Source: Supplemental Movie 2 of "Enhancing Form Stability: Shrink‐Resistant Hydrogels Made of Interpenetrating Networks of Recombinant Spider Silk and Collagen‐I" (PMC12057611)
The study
The authors mix a recombinant spider silk protein carrying an RGD cell-binding motif, eADF4(C16)-RGD, with rat tail collagen-I to make composite hydrogels. They embed different cell types in them and test gel mechanics, changes in gel size and cell behaviour.

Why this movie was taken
It belongs to the cardiac tissue part. Cardiomyocytes derived from human induced pluripotent stem cells were embedded at 25 million cells per mL in 25 µL drops of 10 mg/mL silk protein and 1.6 mg/mL collagen-I, then cultured free floating. The text cites Movie 2 for constructs on day 14 after fabrication; the frames carry no day label, so the day is likely but not certain. No drug treatment is mentioned for this movie. The view is a single greyscale transmitted-light panel, apparently a close-up inside the gel, with no fluorescent marker. The printed clock runs from 0.00 to 9.58 s, about 0.07 s per frame. No scale is given.

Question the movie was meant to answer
Do the embedded cells and surrounding gel move at this time in culture, and if so, how far and with what timing?

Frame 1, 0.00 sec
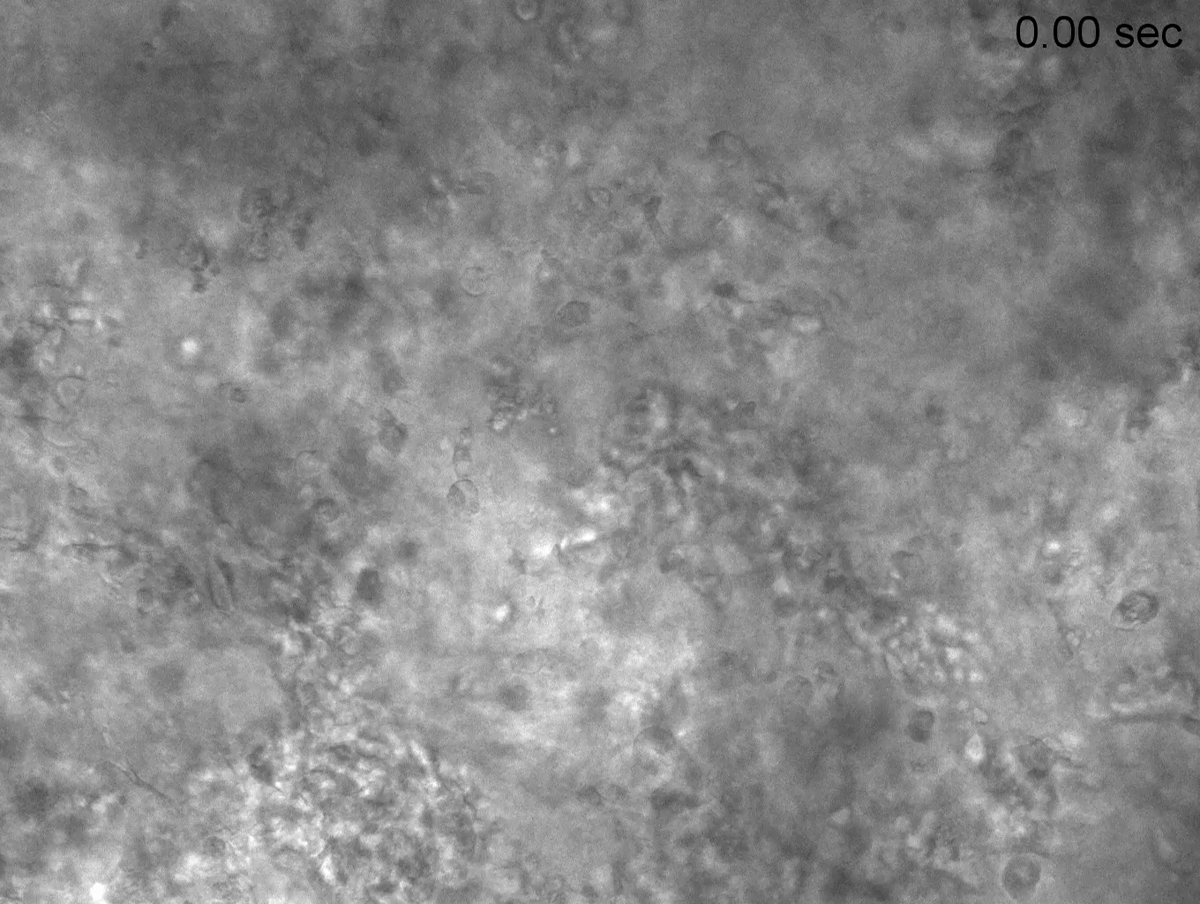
The living part of this gel is human iPSC-derived cardiomyocytes, held in a network of spider silk protein and collagen-I. In such cells, an action potential opens L-type calcium channels, the sarcoplasmic reticulum releases more calcium, and the sarcomeres shorten; calcium removal then lets them relax. Spontaneous firing is common because these cells stay immature. Integrins can grip the silk's RGD motif and collagen, so shortening should pull on the matrix, whose elasticity helps restore its shape. Where cells touch, gap junctions can pass the impulse on and synchronise neighbours. The movie tests whether such force moves cells and gel, how far, and with what rhythm.

Here the cells are unevenly distributed: dense, granular patches that are probably cell aggregates lie among paler, cell-poor matrix, with scattered rounded cells and a few thin, elongated profiles that could be spread cells or fibre bundles. The rounded cells have little visible spreading, and some may be poorly attached or dead; without a viability or sarcomere label, I cannot tell. Much of the blur comes from cells and gel above and below focus. A single frame cannot separate rest from contraction, so it serves as the position reference: displacement that recurs and reverses would indicate beating, whereas steady one-way movement would suggest drift.

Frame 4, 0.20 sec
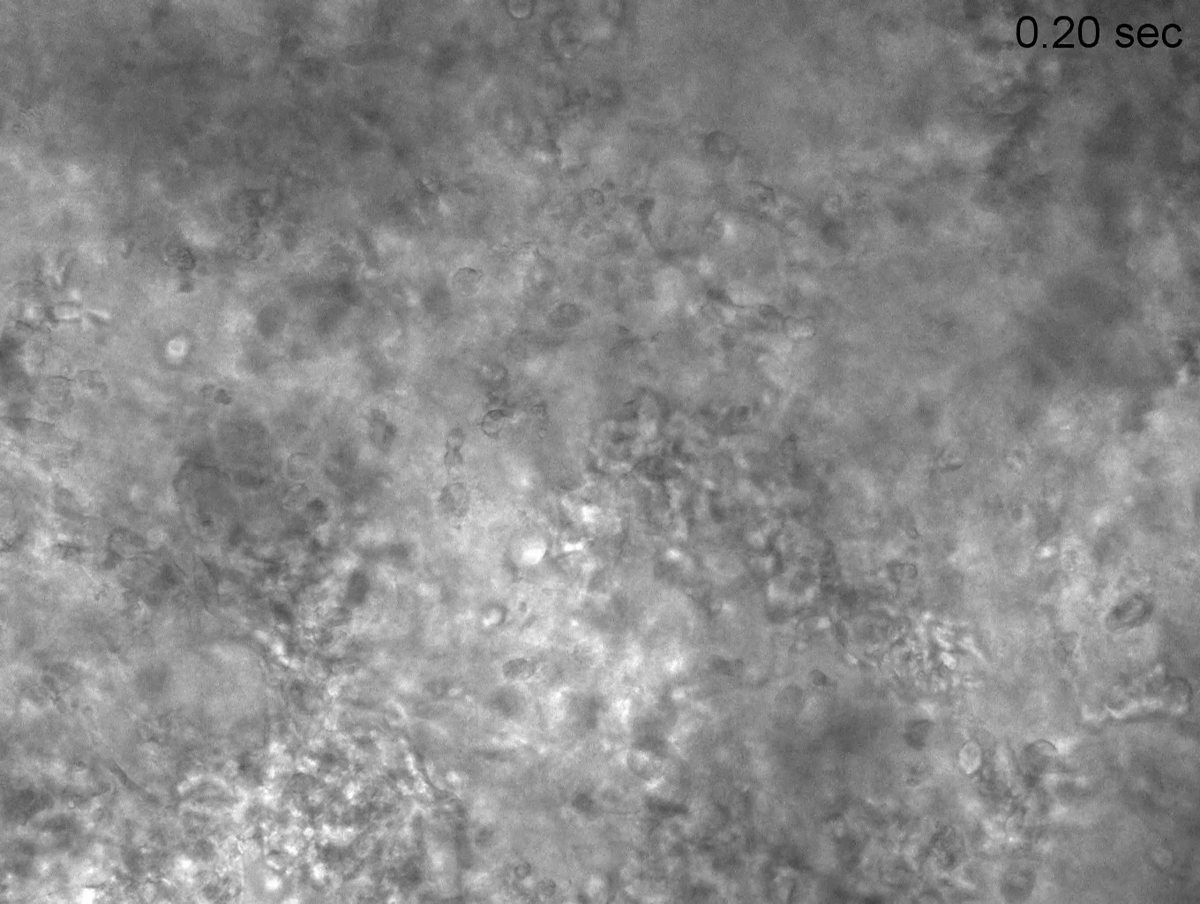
The construct is moving as a mechanically linked body, which fits cardiomyocyte force passing through the gel, although no reversal has yet shown that this is a beat. Within 0.20 s, rounded cells, dense patches and the surrounding matrix all shift mainly the same way. The shift is fastest in the first two intervals and is slowing by 0.20 s.

The motion is uneven: cells on the left travel roughly twice as far sideways as those on the right, and lower cells also move downward while the uppermost barely do. Rigid drift alone would not produce this, so the gel is probably deforming. Several cells sharpen or blur, including a rounded one beside the bright streak, so tissue is also moving through the focal plane.

The rounded cells keep their shapes, so they are probably carried passively. Neighbours spread slightly apart, which could mean relaxation here or pulling by contraction elsewhere; one stroke cannot decide.

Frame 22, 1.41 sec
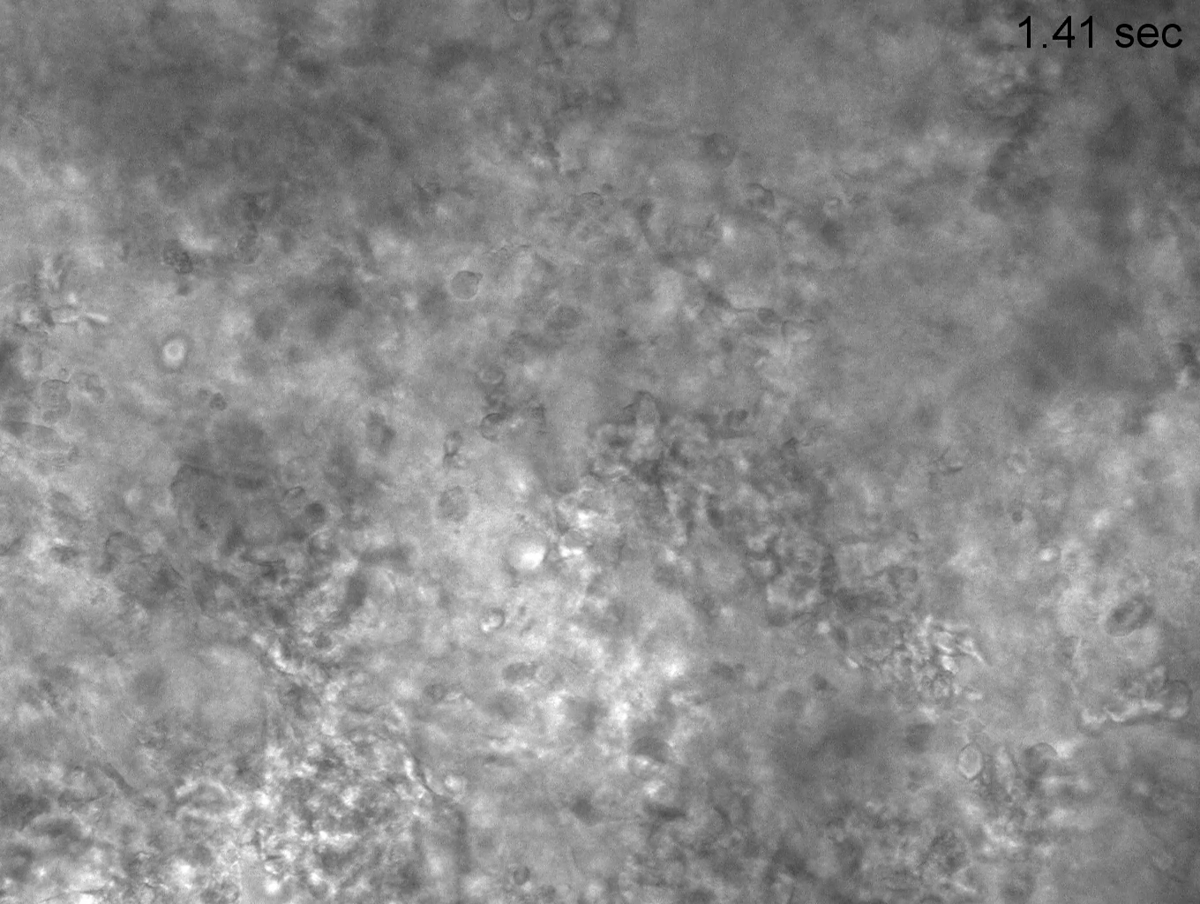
The gel has most likely settled into the rest phase between beats. Cells creep slightly further along their earlier path, about 3 to 5 pixels, mostly by about 0.6 s, then hold nearly still to 1.41 s without reversing. Some profiles also change focus early, such as a spindle-shaped one beside the dense patch on the left, and then stay steady, so the depth movement has stopped too.

A fast shift that slows to a long plateau looks like relaxation: calcium is pumped back into the sarcoplasmic reticulum, crossbridges detach, and the stretched silk-collagen network recoils, with viscous drag probably giving the slow tail. A contraction held for around 0.8 s would be unusually long for these cells, and neighbours spreading apart also fits relaxation. The frame at 0.00 s was therefore probably partly contracted, making this plateau the better rest reference. A single settling movement of the free-floating gel remains possible; a beat should throw cells quickly back toward their 0.00 s positions.

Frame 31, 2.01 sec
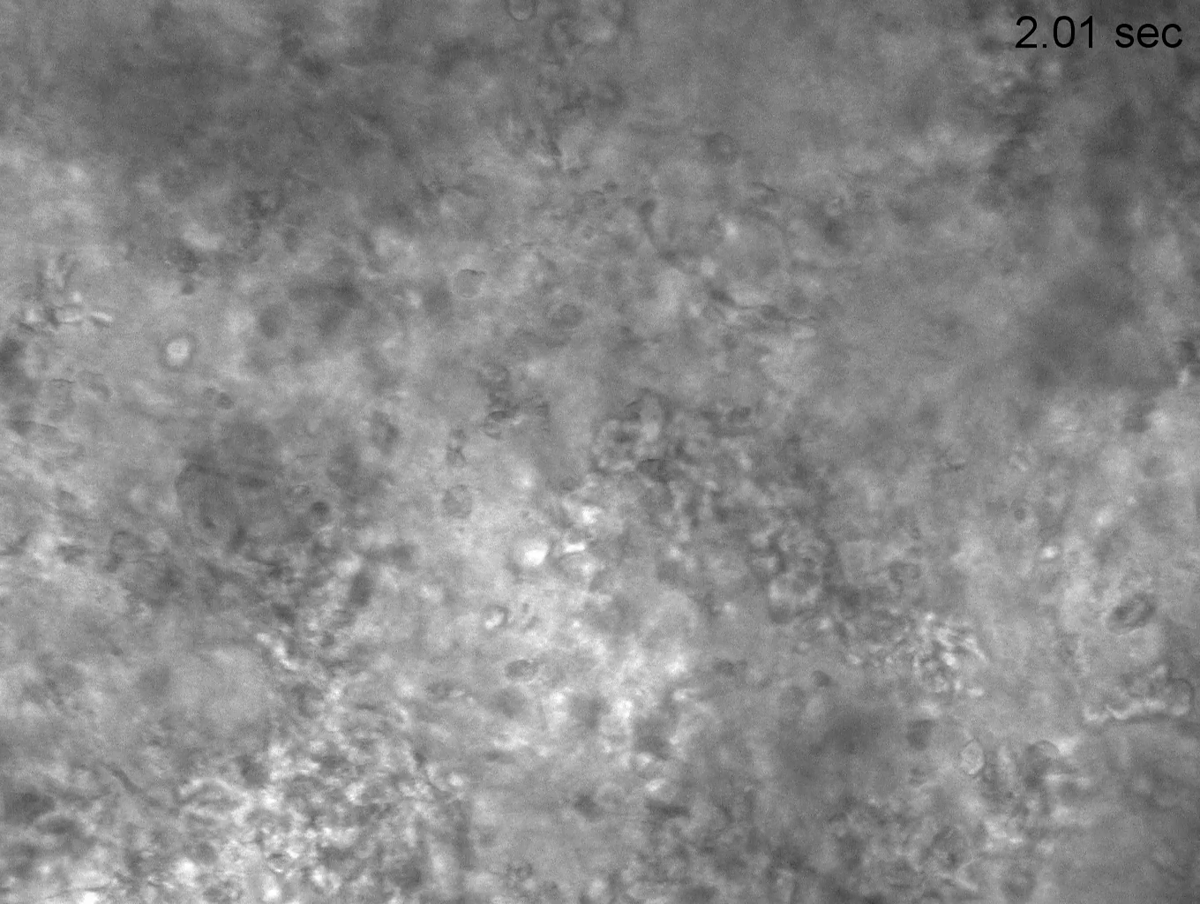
A new contraction has most likely begun, ending the rest phase. Cells and matrix hold still until about 1.88 s, then by 2.01 s the whole view shifts together by about 2 to 5 pixels, generally more on the left. Lower cells now move slightly upward, reversing their earlier downward path, while the uppermost shift almost purely sideways. The spindle-shaped cell beside the left dense patch loses its sharp outline again and a thin fibre near the lower aggregate fades, so tissue is probably also moving in depth.

This quick reversal favours beating over a single settling movement and supports reading the plateau as rest. Underneath, a fresh action potential and calcium release have probably restarted sarcomere shortening, pulling rounded cells along through the silk-collagen network. Shared onset could reflect electrical coupling or passive pull from contracting tissue elsewhere. The stroke's peak is not established, and rhythm needs another beat; since the earlier contraction began before recording, this beat-to-beat interval exceeds about 1.9 s.

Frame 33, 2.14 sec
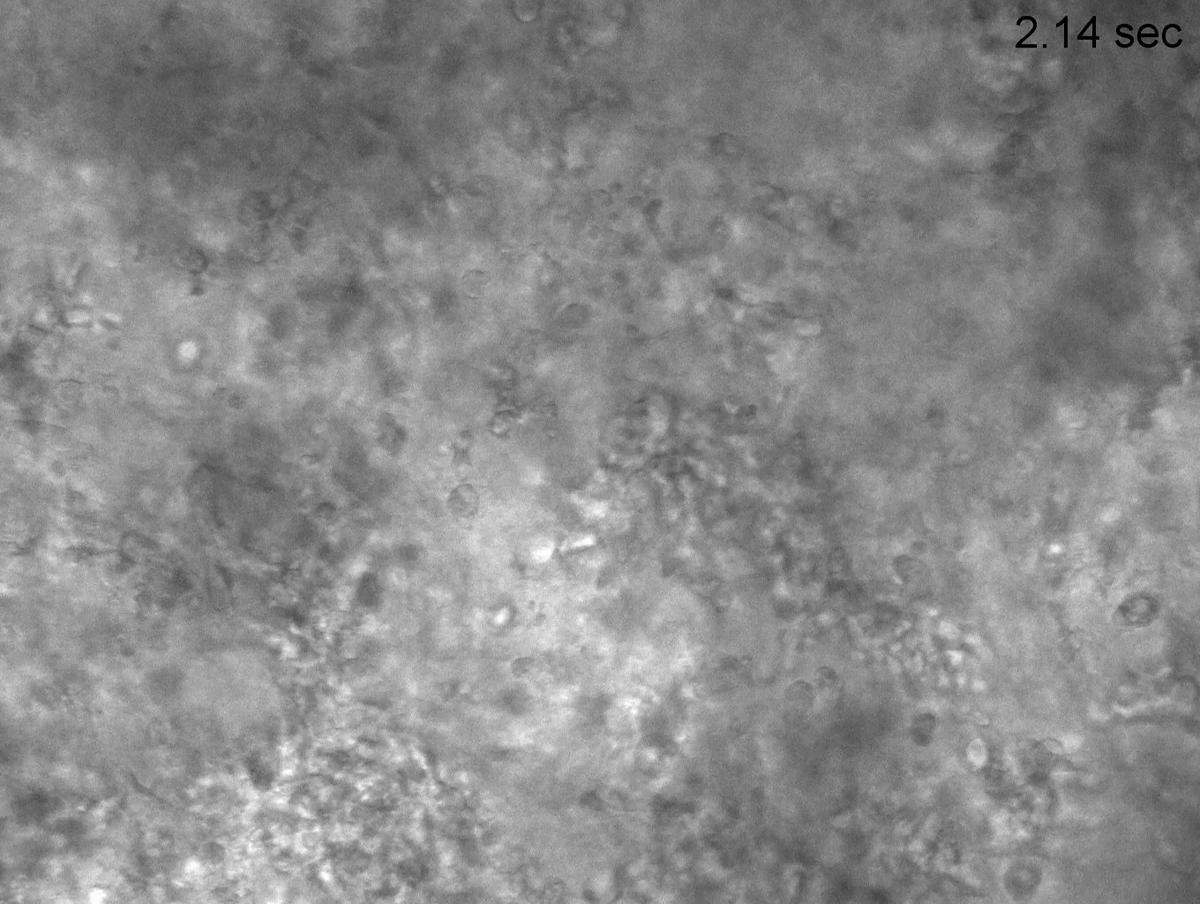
The contraction is still building: cells and matrix keep moving along the path begun by 2.01 s, now by roughly 0.3 to 0.8% of the view's width, against about 0.1 to 0.5% in the previous 0.13 s. Frame-to-frame speed is steady with no clear slowing, so sarcomeres are probably still shortening and peak displacement has not been reached.

The pattern now shows convergence. Cells on the left travel two to three times as far sideways as those on the right, lower-right cells rise, and the uppermost move slightly down, so the tissue between them has been drawn closer by about 0.6 to 0.7% along both axes since rest. A simple pull from beyond the right side would move the nearest, right-hand tissue most and stretch the rest. The opposite gradient argues that the tissue within this view is itself being shortened. The shared sideways shift then probably means that the view lies to one side of the point the gel is contracting toward. A tilt or change in depth could mimic part of it, since the rounded cell at far right sharpens while one in the lower centre fades. Rounded cells show no clear shortening of their own and still look like passengers.

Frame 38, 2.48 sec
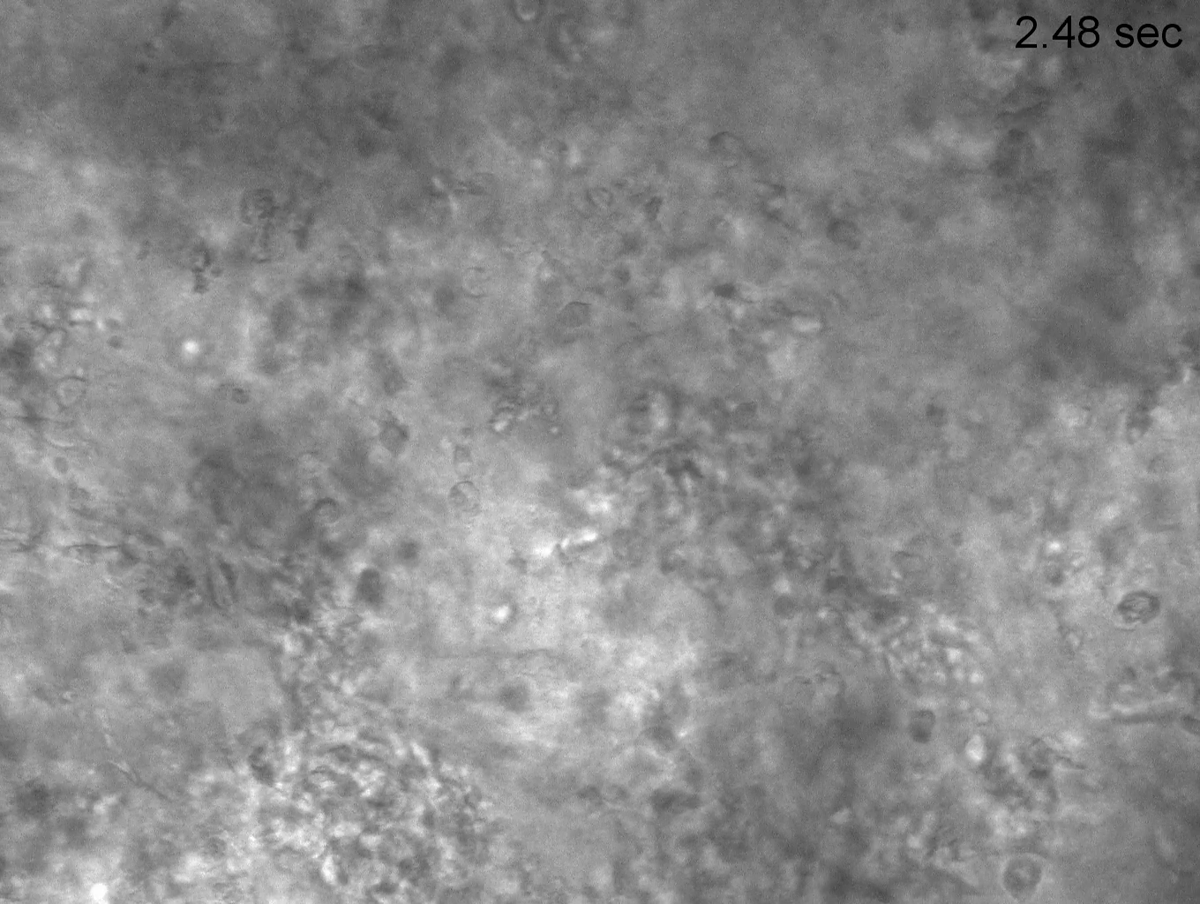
The contraction has reached its peak, and the tissue has begun to relax. Cells on the left advance about 0.6% of the view's width beyond their 2.14 s positions and central ones about 0.4%. They stall near 2.35 s, and by 2.48 s have slipped most of that distance back. The far-right cells stop slightly earlier and are already at or behind where they were at 2.14 s. Time to peak is therefore about 0.4 s, within the roughly 0.16 to 0.45 s reported for single iPSC-derived cardiomyocytes [PMC3984432], so the gel load need not have slowed the stroke. This turnaround within one stroke makes drift unlikely and strongly supports a beat.

The return does not simply retrace the stroke. Sideways movement has lost about a quarter of its peak while the in-plane convergence has lost only about a tenth, and lower cells keep most of their upward gain, so the gel stays drawn together. The cell beside the bright streak remains faded, and thin fibres and a spindle-shaped cell on the left stay sharp, so the depth position is also still displaced. Calcium is presumably being cleared and crossbridges are detaching, with regions relaxing unevenly, as the earlier turn on the right suggests, or the gel recoiling with a viscous lag.

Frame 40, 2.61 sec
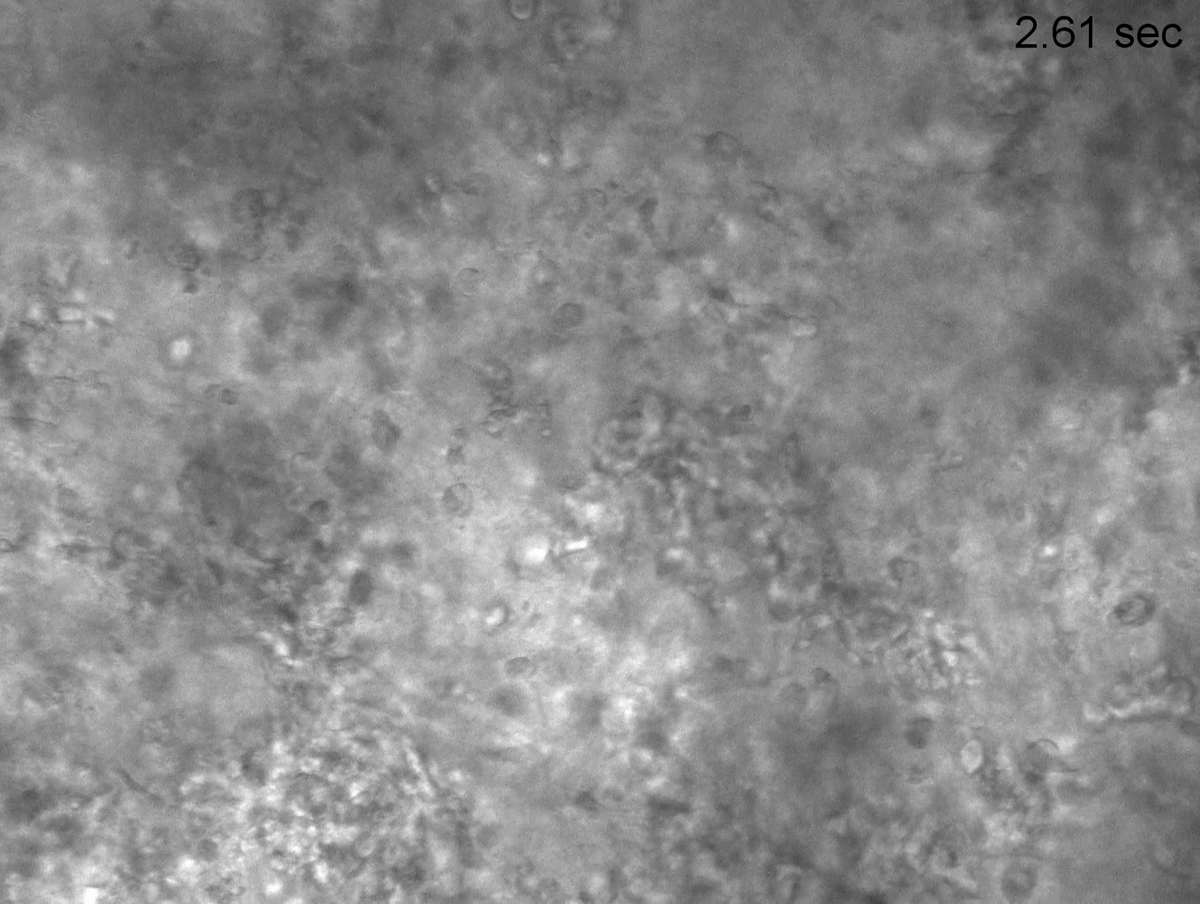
The gel is now in the fast part of relaxation, and the return that lagged at 2.48 s has caught up. Cells on the left slide back about 8 pixels, central ones about 7 and those on the far right about 3 to 5, undoing the unequal stroke. The steps before and after 2.55 s are similar, so recoil is not clearly slowing and roughly matches the speed of the upstroke.

Lower-right cells now drop about 5 to 6 pixels while the topmost rises slightly, so tissue drawn together is spreading apart again. Depth is recovering too: the cell beside the bright streak and a rounded one in the lower centre re-emerge, mostly after 2.55 s, while fibres on the left fade.

Probably, falling cytosolic calcium is releasing crossbridges, and elastic energy stored in the silk-collagen network is helping return the passively carried cells. The later vertical return suggests uneven relaxation or a viscoelastic lag; these frames cannot separate the two.

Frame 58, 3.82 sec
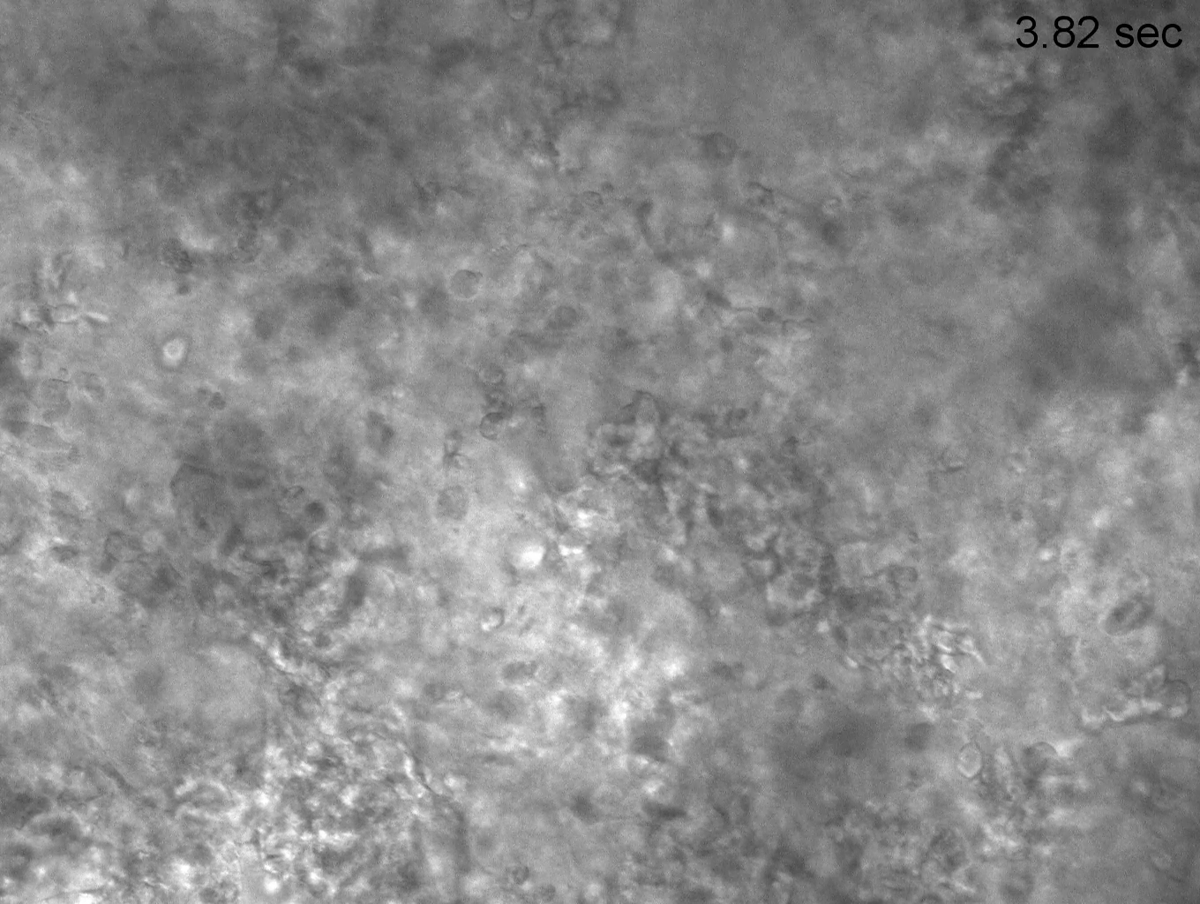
The gel has finished relaxing and is back in the rest phase between beats. Cells slide only about 2 to 6 pixels further along the return path, the left and centre again slightly more than the upper and far-right cells. Most of this is over by about 3.0 to 3.2 s, and they then hold nearly still to 3.82 s. The branched cell above the bright streak and the thin fibre beside the lower aggregate sharpen by about 2.8 s and stay sharp, so tissue depth has settled too.

The fast recoil with a slow tail repeats the opening sequence, strengthening the view that the movie began during relaxation. Cytosolic calcium is presumably low and crossbridges mostly detached, while the viscous network supplies the tail.

The visible beat lasted roughly 1.1 to 1.3 s. No new stroke follows, so this interval also exceeds about 1.9 s. If 0.00 s matches the phase near 2.5 s, the period would be roughly 2.5 s, which the next onset can test.

